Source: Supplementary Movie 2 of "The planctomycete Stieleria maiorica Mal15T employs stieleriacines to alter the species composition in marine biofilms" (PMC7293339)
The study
The authors isolated a new marine bacterium of the phylum Planctomycetes, Stieleria maiorica strain Mal15T, from sediment off Mallorca. It makes small molecules called stieleriacines (N-acylated tyrosine derivatives). They ask what the main one, stieleriacine A1, does to the strain itself and to other marine bacteria.

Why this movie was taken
It is the treated half of a pair; the other movie shows cells given only the solvent, acetone. Mal15T cells are held by elastic trapping in a CellASIC ONIX microfluidic chamber at 28 °C, under a constant flow of medium (M1H NAG ASW) containing 1.34 µM stieleriacine A1 dissolved in acetone. The flow carries away what the cells secrete. Single panel, phase contrast, no fluorescent marker. Images were taken every 10 min for about 32 h; the clock printed in the frames runs from 0 h to 30 h. Scale bar 5 µm.

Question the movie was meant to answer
How do individual cells behave over time, in growth and division, when stieleriacine A1 is supplied, and when do any changes occur?

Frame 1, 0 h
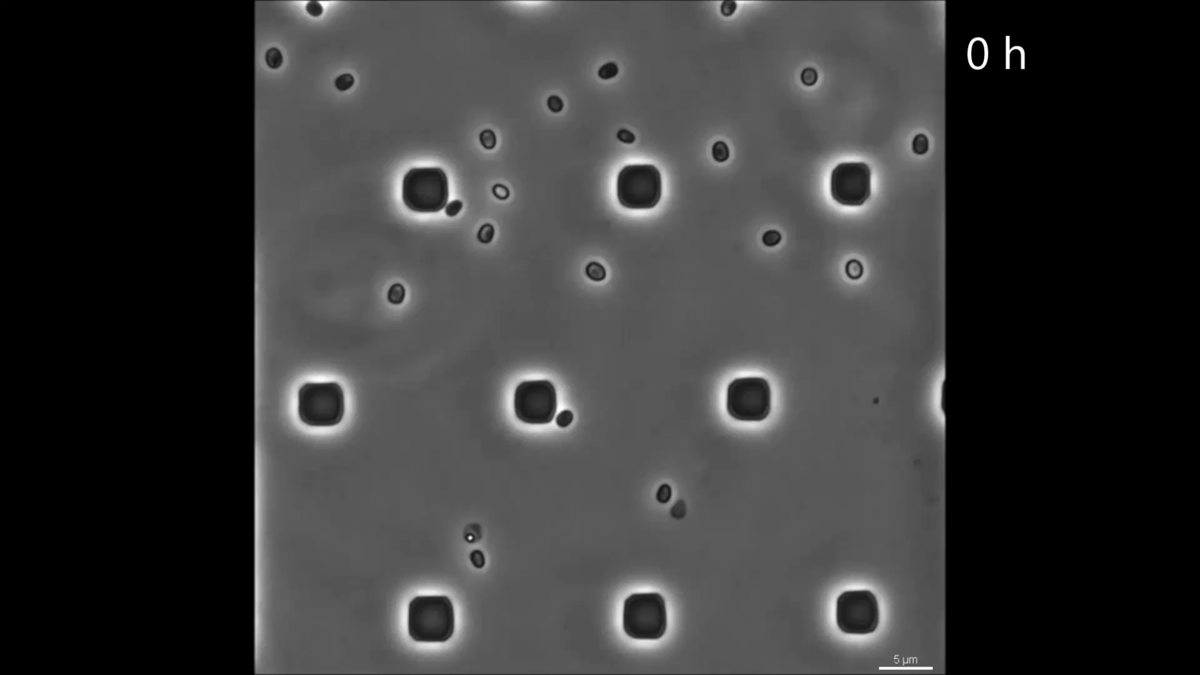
These are single cells of Stieleria maiorica, a planctomycete. Known planctomycetes of this group lack FtsZ and multiply by budding: a mother grows a smaller daughter from one pole, then releases it. In many relatives the daughter swims before settling, while the mother stays attached and can bud again. Growth should therefore appear first as a swelling at one pole, not as a constriction at mid-cell.

The elastic chamber, its ceiling held up by square posts, pins the cells so that each can be followed. Flow removes what they secrete, so the supplied stieleriacine A1 should dominate their exposure. The experiment asks whether and when it changes the start of growth, budding rate or cell survival; attributing an effect to it needs the acetone-only movie.

At 0 h the population is sparse, with about two dozen ovoid cells roughly 1.5–2 µm long, mostly solitary and without an obvious bud, so most are probably between divisions or not yet growing. Most are phase-dark, as expected of dense, intact cytoplasm; a few with paler centres could be less dense or simply at another focal height. Two cells lie beside pale, irregular bodies, one containing a bright granule, probably damaged or dying cells. A single frame cannot show whether any cell is growing.

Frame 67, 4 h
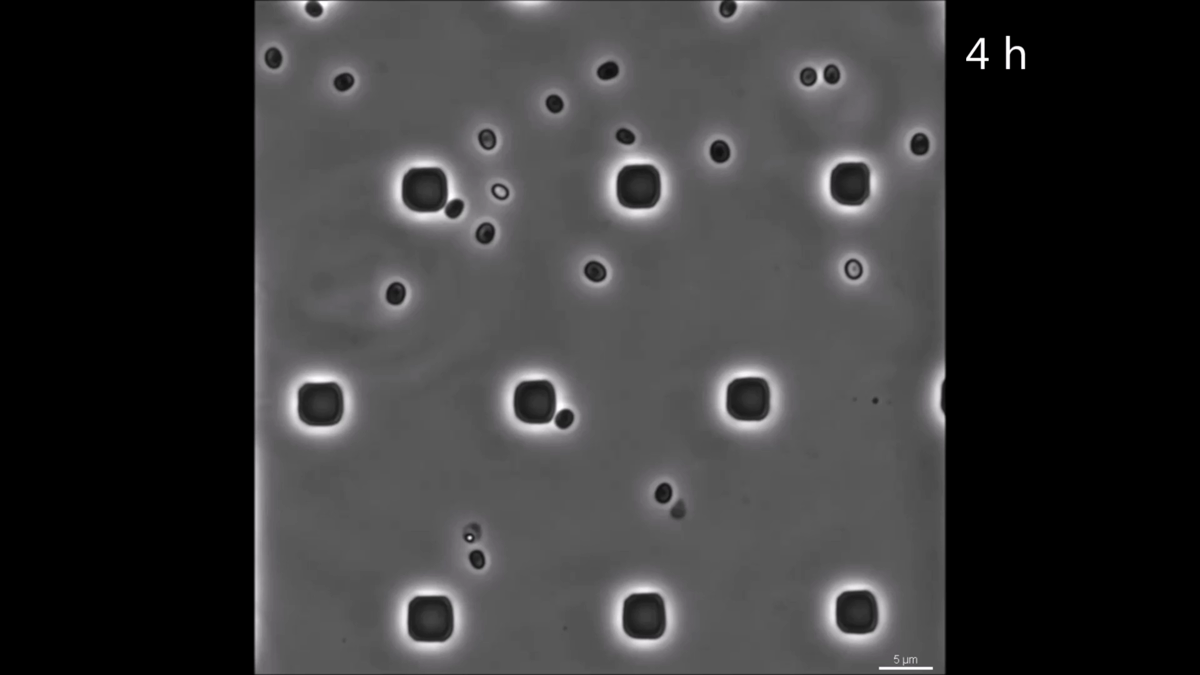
Most of the population is not yet reproducing. The trapped cells stay in place without an evident bud, and many look slightly larger, rounder and darker, which would fit biomass accumulating before the first buds, although a small focus shift could also darken them. Two cells remain pale inside their outlines while neighbours darken, so they are probably depleted or inactive.

The only clear event is movement. A solitary cell leaves its site, lies against a neighbour at about 1 h, then separates and travels on, ending beside a different neighbour by 4 h. Assuming this is the same cell throughout, the contact was not budding: its original position emptied as the pair appeared, and the total cell number has not risen. Its path turns more than once, arguing against simple steady flow. It may be a motile daughter-type cell or a weakly held cell being repositioned; sampling every 10 min cannot distinguish these.

Neither widespread lysis nor an early burst of division is visible under stieleriacine A1.

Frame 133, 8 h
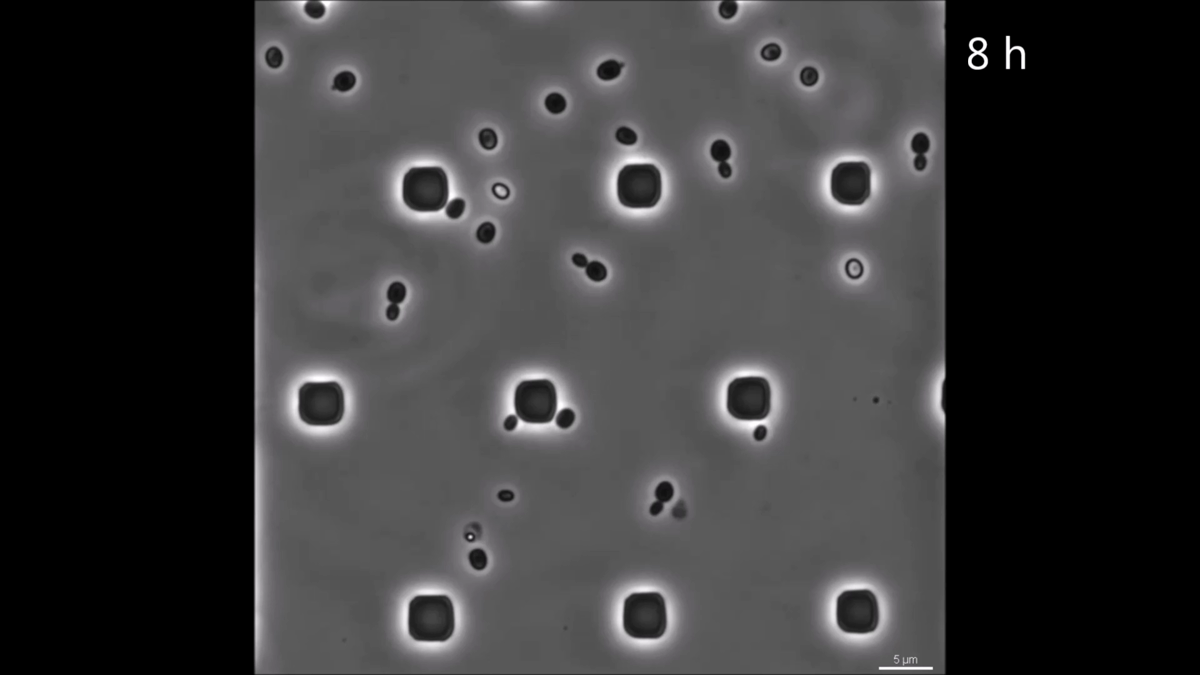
The population has left its lag and entered its first budding round, with stieleriacine A1 present. A first bud is clear while the clock still reads 5 h, and many more appear from just before 7 h. By 8 h three mothers have released daughters, five carry well-grown buds and two have just started tiny ones. This supports the earlier reading that darkening cells were building biomass.

Each bud starts as a narrow polar knob and fills out into a small ovoid on a tight neck, while the mother keeps her size. New envelope growth is therefore probably concentrated in the bud, which also needs a chromosome before separation. From visible knob to release takes roughly 1.5–2 h, much less than the lag.

Mothers stay put, whereas three small free cells now lie several micrometres away, two against posts. They may swim or be carried by flow. The earlier wanderer has stopped since about 6 h. Both pale cells remain inactive. Whether stieleriacine A1 shortened the lag requires the acetone movie.

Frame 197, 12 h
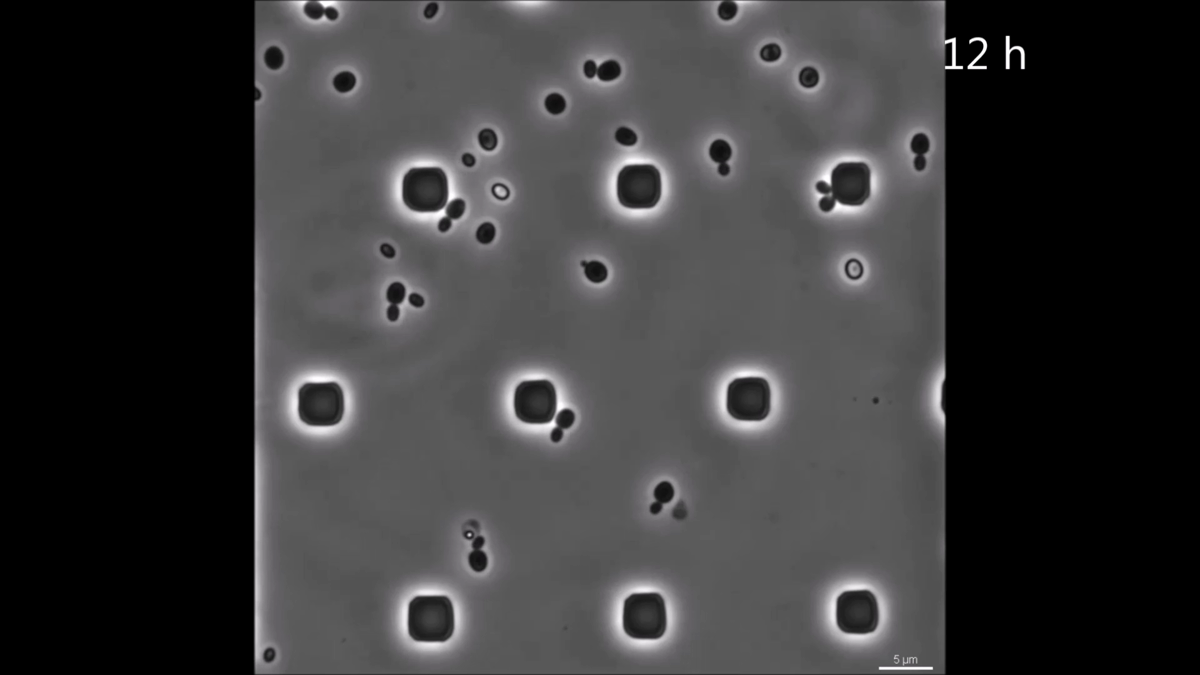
The attached mothers have moved from a first budding into repeated cycles. All five that carried well-grown buds at 8 h released them between about 8.7 and 9.8 h, stayed unbudded for roughly 2–2.7 h, then began new buds at 11–12 h. From one knob to the next therefore takes about 4–4.8 h, shorter than the initial lag. Each new bud arises at the same pole as the last, so the mother probably retains a polar growth site there; the bare interval may serve to replicate and segregate the next chromosome.

Other cells join late, some starting their first visible bud only after 10 h, so the population is not synchronous. Three paler-centred cells remain unbudded, and the two ghost-like cells are unchanged. A large unbudded founder at the left edge loses its bright interior between successive images at about 9.5 h and turns uniformly dark. That is too abrupt for growth; a sudden change in envelope permeability is one possibility.

Most released daughters shift position or disappear from view, so mothers reproduce while local cell number hardly rises. Two small cells have settled against a post, but no daughter has clearly budded. Swimming and flow remain indistinguishable. Stieleriacine A1 at this dose does not block repeated budding.

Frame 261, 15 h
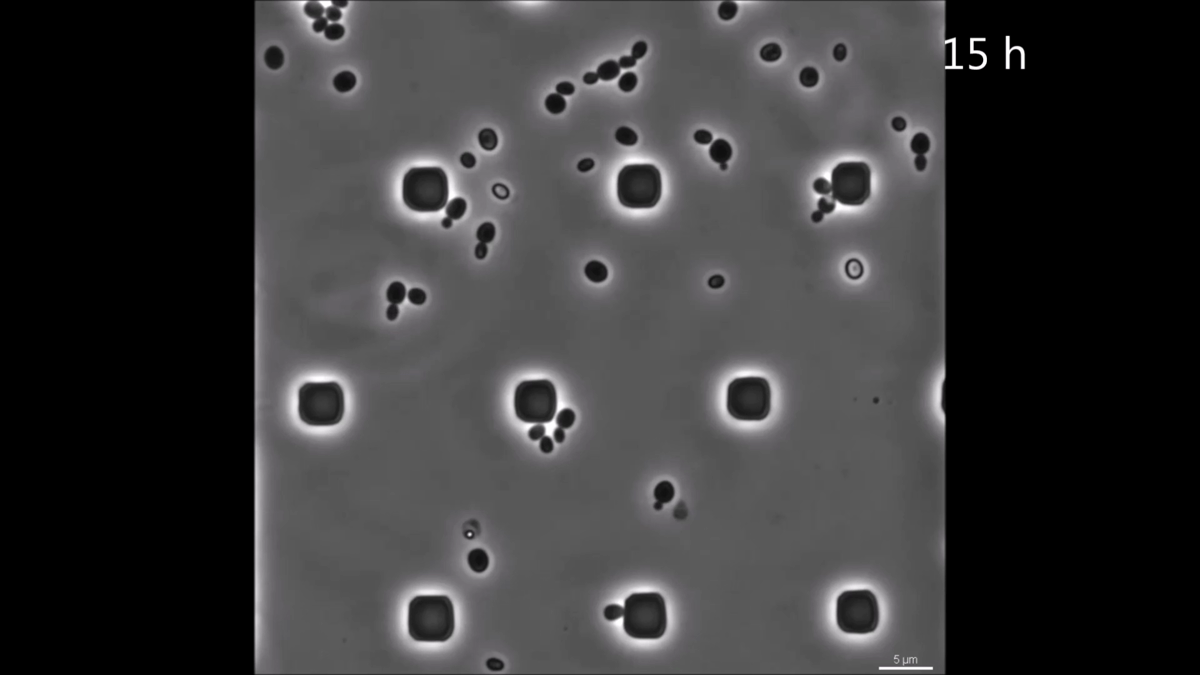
Budding continues under stieleriacine A1, and daughters now begin to accumulate locally and to reproduce. Mothers carrying buds at 12 h released them between about 12.7 and 14.1 h. Several stayed bare for roughly 2–2.4 h, then budded again from the same pole by 15 h, supporting a retained polar growth site and a cycle near 4 h.

A daughter that settled at the upper-right post around 10 h grows its own first knob at about 15.2 h. The knob enlarges over successive images, so it is a bud rather than an arrival, about 5 h after settling. A settled daughter beside the left-hand mother has become rounder and larger, probably maturing. Other full-sized small cells appear without a knob stage, and some touch a cell or post and leave, so their hold is reversible. Motile daughters would explain this, though flow remains possible.

One paler-centred cell, unbudded at 12 h, grew and released a bud, so a pale centre alone does not mean inactivity. Of the two ghost-like cells, the one near the upper-left post abruptly loses brightness at about 15.3 h and begins to grey, without enlarging or budding. This could be water entry through a failing envelope or the start of recovery.

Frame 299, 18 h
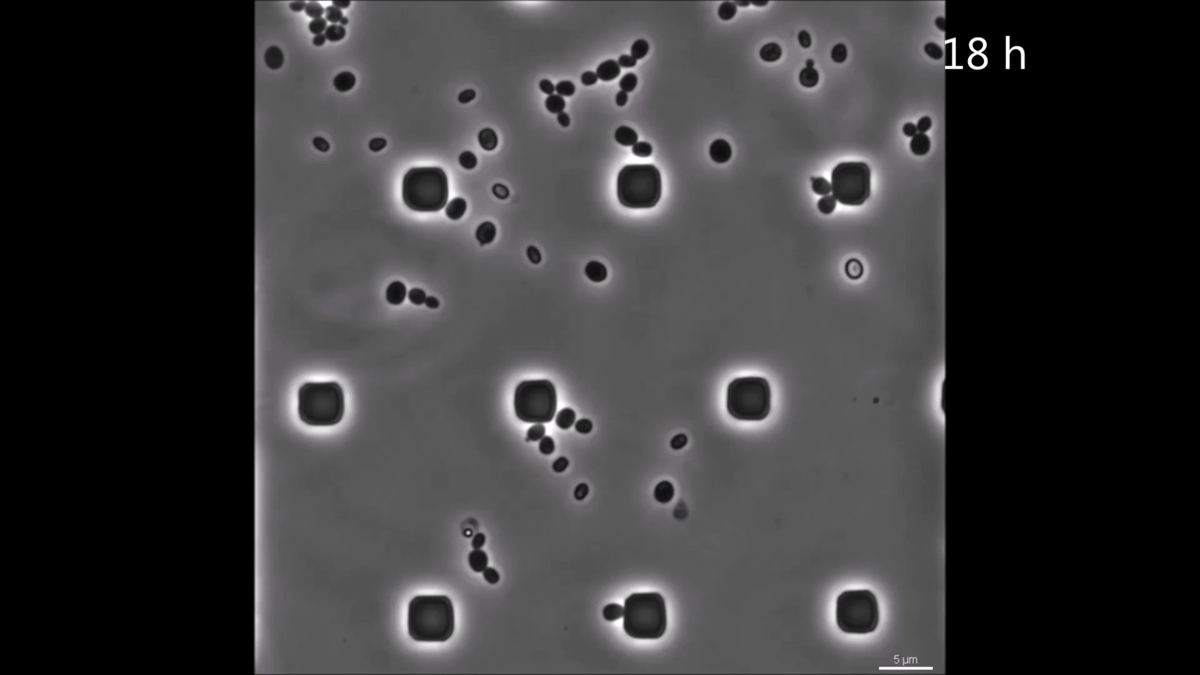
More daughters are joining reproduction, which turns steady output from a few mothers into branching population growth. The small cell that settled beside the left-hand mother at about 12 h sprouts a knob at its free end at about 17.4 h, and that knob enlarges by 18 h. Settled cells against two posts also carry new knobs. Settling to first bud takes about 4–7 h in these cells, longer than an established mother's bare pause, probably to reach a size or chromosome threshold.

Established mothers keep cycling. The solitary mother between the post rows goes from faint knob to release in about 1.9 h; another, bare since about 15 h, starts its next bud at the same pole by 18 h.

More small free cells are present. Some touch mothers and leave, while others remain. Their contacts and changing paths in several directions favour swimming daughters over simple drift, without proving it. The ghost-like cell near the upper-left post keeps darkening inside the same outline, while the other stays bright and inactive. The left-edge founder that darkened at about 9.5 h is slowly turning greyer without budding, so gradual loss of content is possible, although I see no cell burst under stieleriacine A1.

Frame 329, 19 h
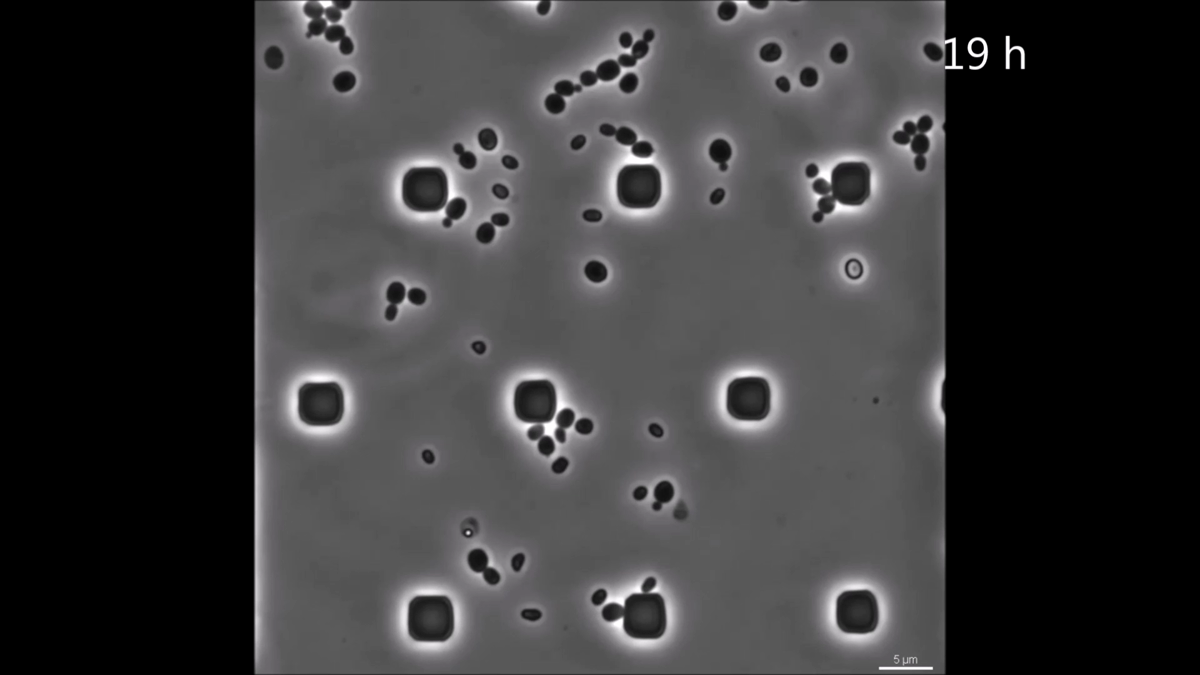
Second-generation reproduction continues: settled daughters are releasing their own offspring. The small cell beside the left-hand mother, which grew its first knob at about 17.4 h, sheds its bud at about 18.9 h; the mother's new knob appears at the same time point, although one coincidence cannot show whether the two cells influence each other. A cell settled at the central post also loses its well-grown bud by the end of the interval.

Bud growth is shorter than the bare pause. One mother beside the upper-left post goes from a first point to release in about 1.6 h, against roughly 2–2.5 h between buds, so the bare interval and maturation take up most of the cycle. Several previously bare cells, including some against posts, have started knobs in the last 10–20 min.

Free small cells change place at nearly every time point, while a few lodge beside mothers. The ghost-like cell near the upper-left post has darkened further but neither enlarges nor buds; the other stays bright. Stieleriacine A1 causes no visible arrest, and no cell bursts.

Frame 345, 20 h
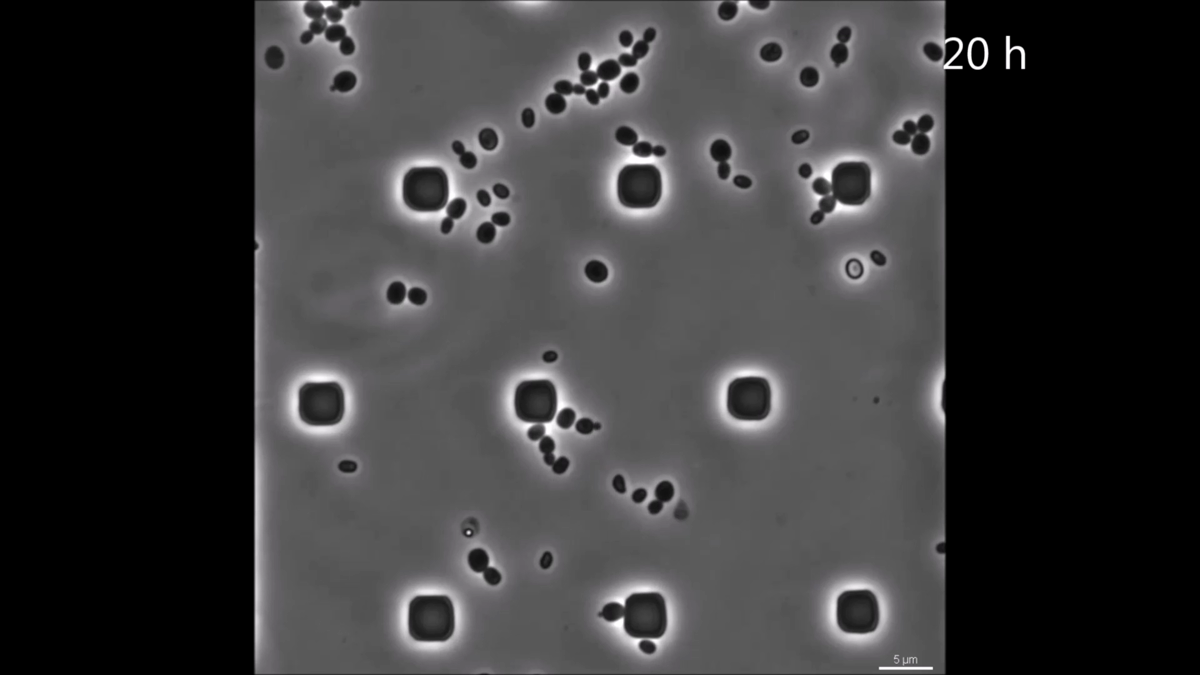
The population is in steady, unsynchronised budding, with mothers at every stage of the cycle. The left-hand mother, which began a bud at about 18.9 h, has lost it by 20.7 h, while the settled daughter beside her is still bare after shedding her own. Her bud phase of about 1.7 h is again shorter than her bare pause. Cells above the upper central post and in the right-hand cluster also release buds. Two isolated mothers with tiny knobs at 19 h now carry well-filled buds on narrow necks.

At least four previously bare cells have started knobs, including two at posts, so reproduction keeps spreading. One near the upper right buds from the pole opposite a full-sized small cell that has just arrived.

Small cells also collect beneath the upper chain, probably by reversible adhesion. The large solitary cell between the post rows remains bare for longer than after her earlier buds, perhaps still preparing her chromosome. The ghost-like cell near the upper-left post is now almost as dark as its neighbours but unbudded; the other stays bright. I see no cell burst under stieleriacine A1.

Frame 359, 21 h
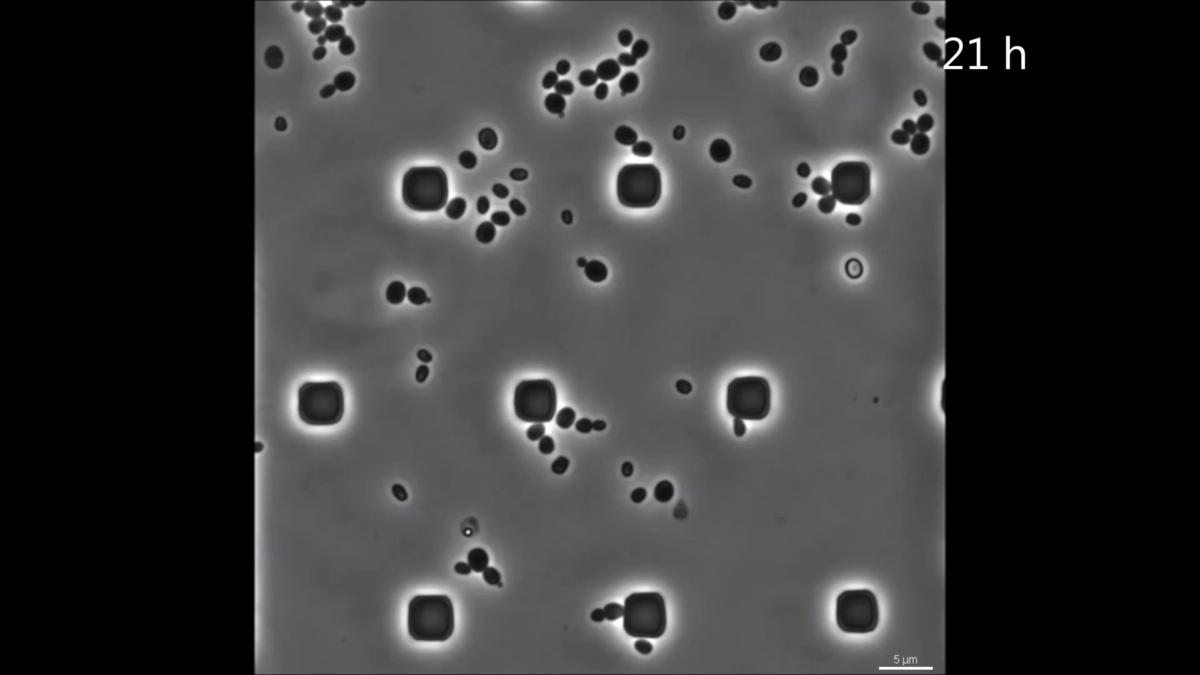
Settled daughters now appear to be repeating the mother's cycle. The one beside the left-hand mother, bare since shedding her first bud at about 18.9 h, grows a new knob at her free end by about 21.5 h. Her bare interval of roughly 2.4 h matches that of established mothers, so the long delay probably belongs to first maturation, with the growing pole retained afterwards. The settled cell beside the lower-left mother also starts a knob.

The large solitary mother between the post rows was only delayed: after about 2.9 h bare, a tiny point at about 21.1 h is a distinct bud by 21.5 h. Elsewhere at least five mothers shed buds, including two around the upper-left post, and then stand bare, while the mother at the lower central post fills out her knob.

More small cells roam, some joining the cluster near the upper-left post, while others leave the upper chain, so adhesion remains reversible. Several pale-centred cells stay unbudded, and I see no cell burst under stieleriacine A1.

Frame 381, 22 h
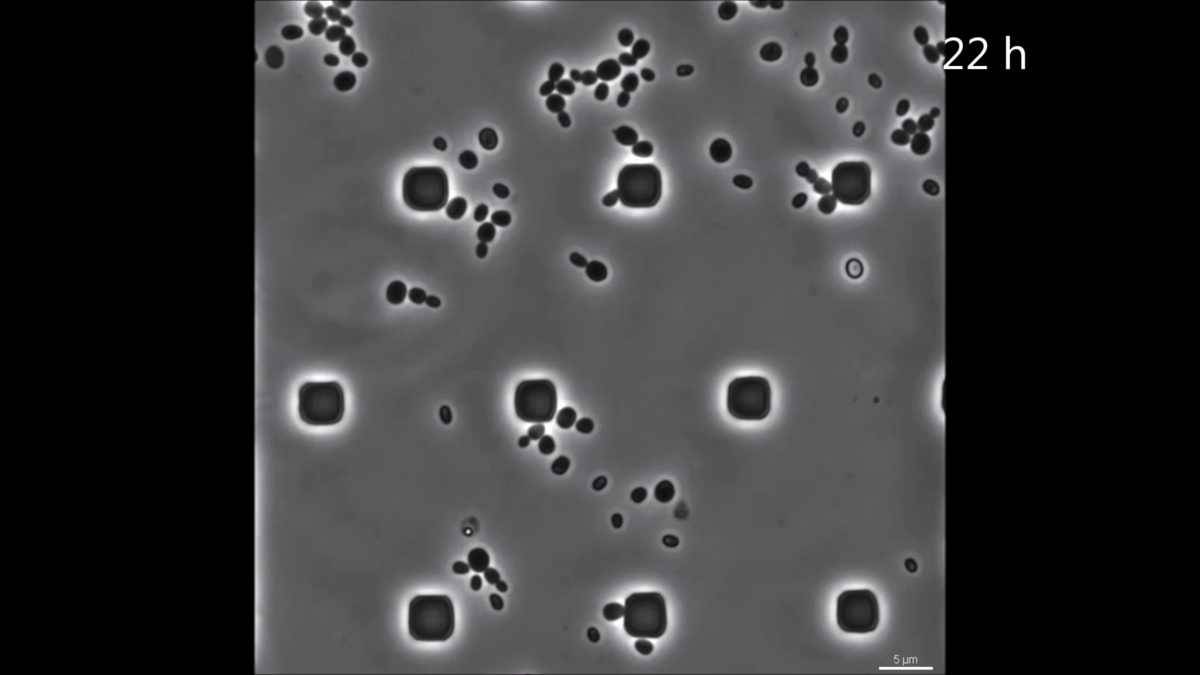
Bud outgrowth and bud release now look like separate steps. The solitary mother between the post rows, restarting after her long pause, fills her knob into a near-full-sized oval by about 22 h, roughly an hour after the first point. The bud then gains almost no length yet is still attached about 40 min later. A final step, perhaps chromosome delivery or neck closure, probably limits separation. The second bud of the settled daughter in the left-hand pair also fills out, while her bare mother waits.

The mother below the upper-left post goes from bare to a well-formed bud within little more than an hour, and the pale-centred cell near the upper right that had budded before starts another, confirming that such cells can be viable. The lower central post mother sheds her bud near the end of the interval; a small free cell then lies nearby, probably that daughter.

Small cells still come and go, but one lodges end-on against the upper central post and stays, consistent with polar attachment. I see no cell burst or arrest under stieleriacine A1.

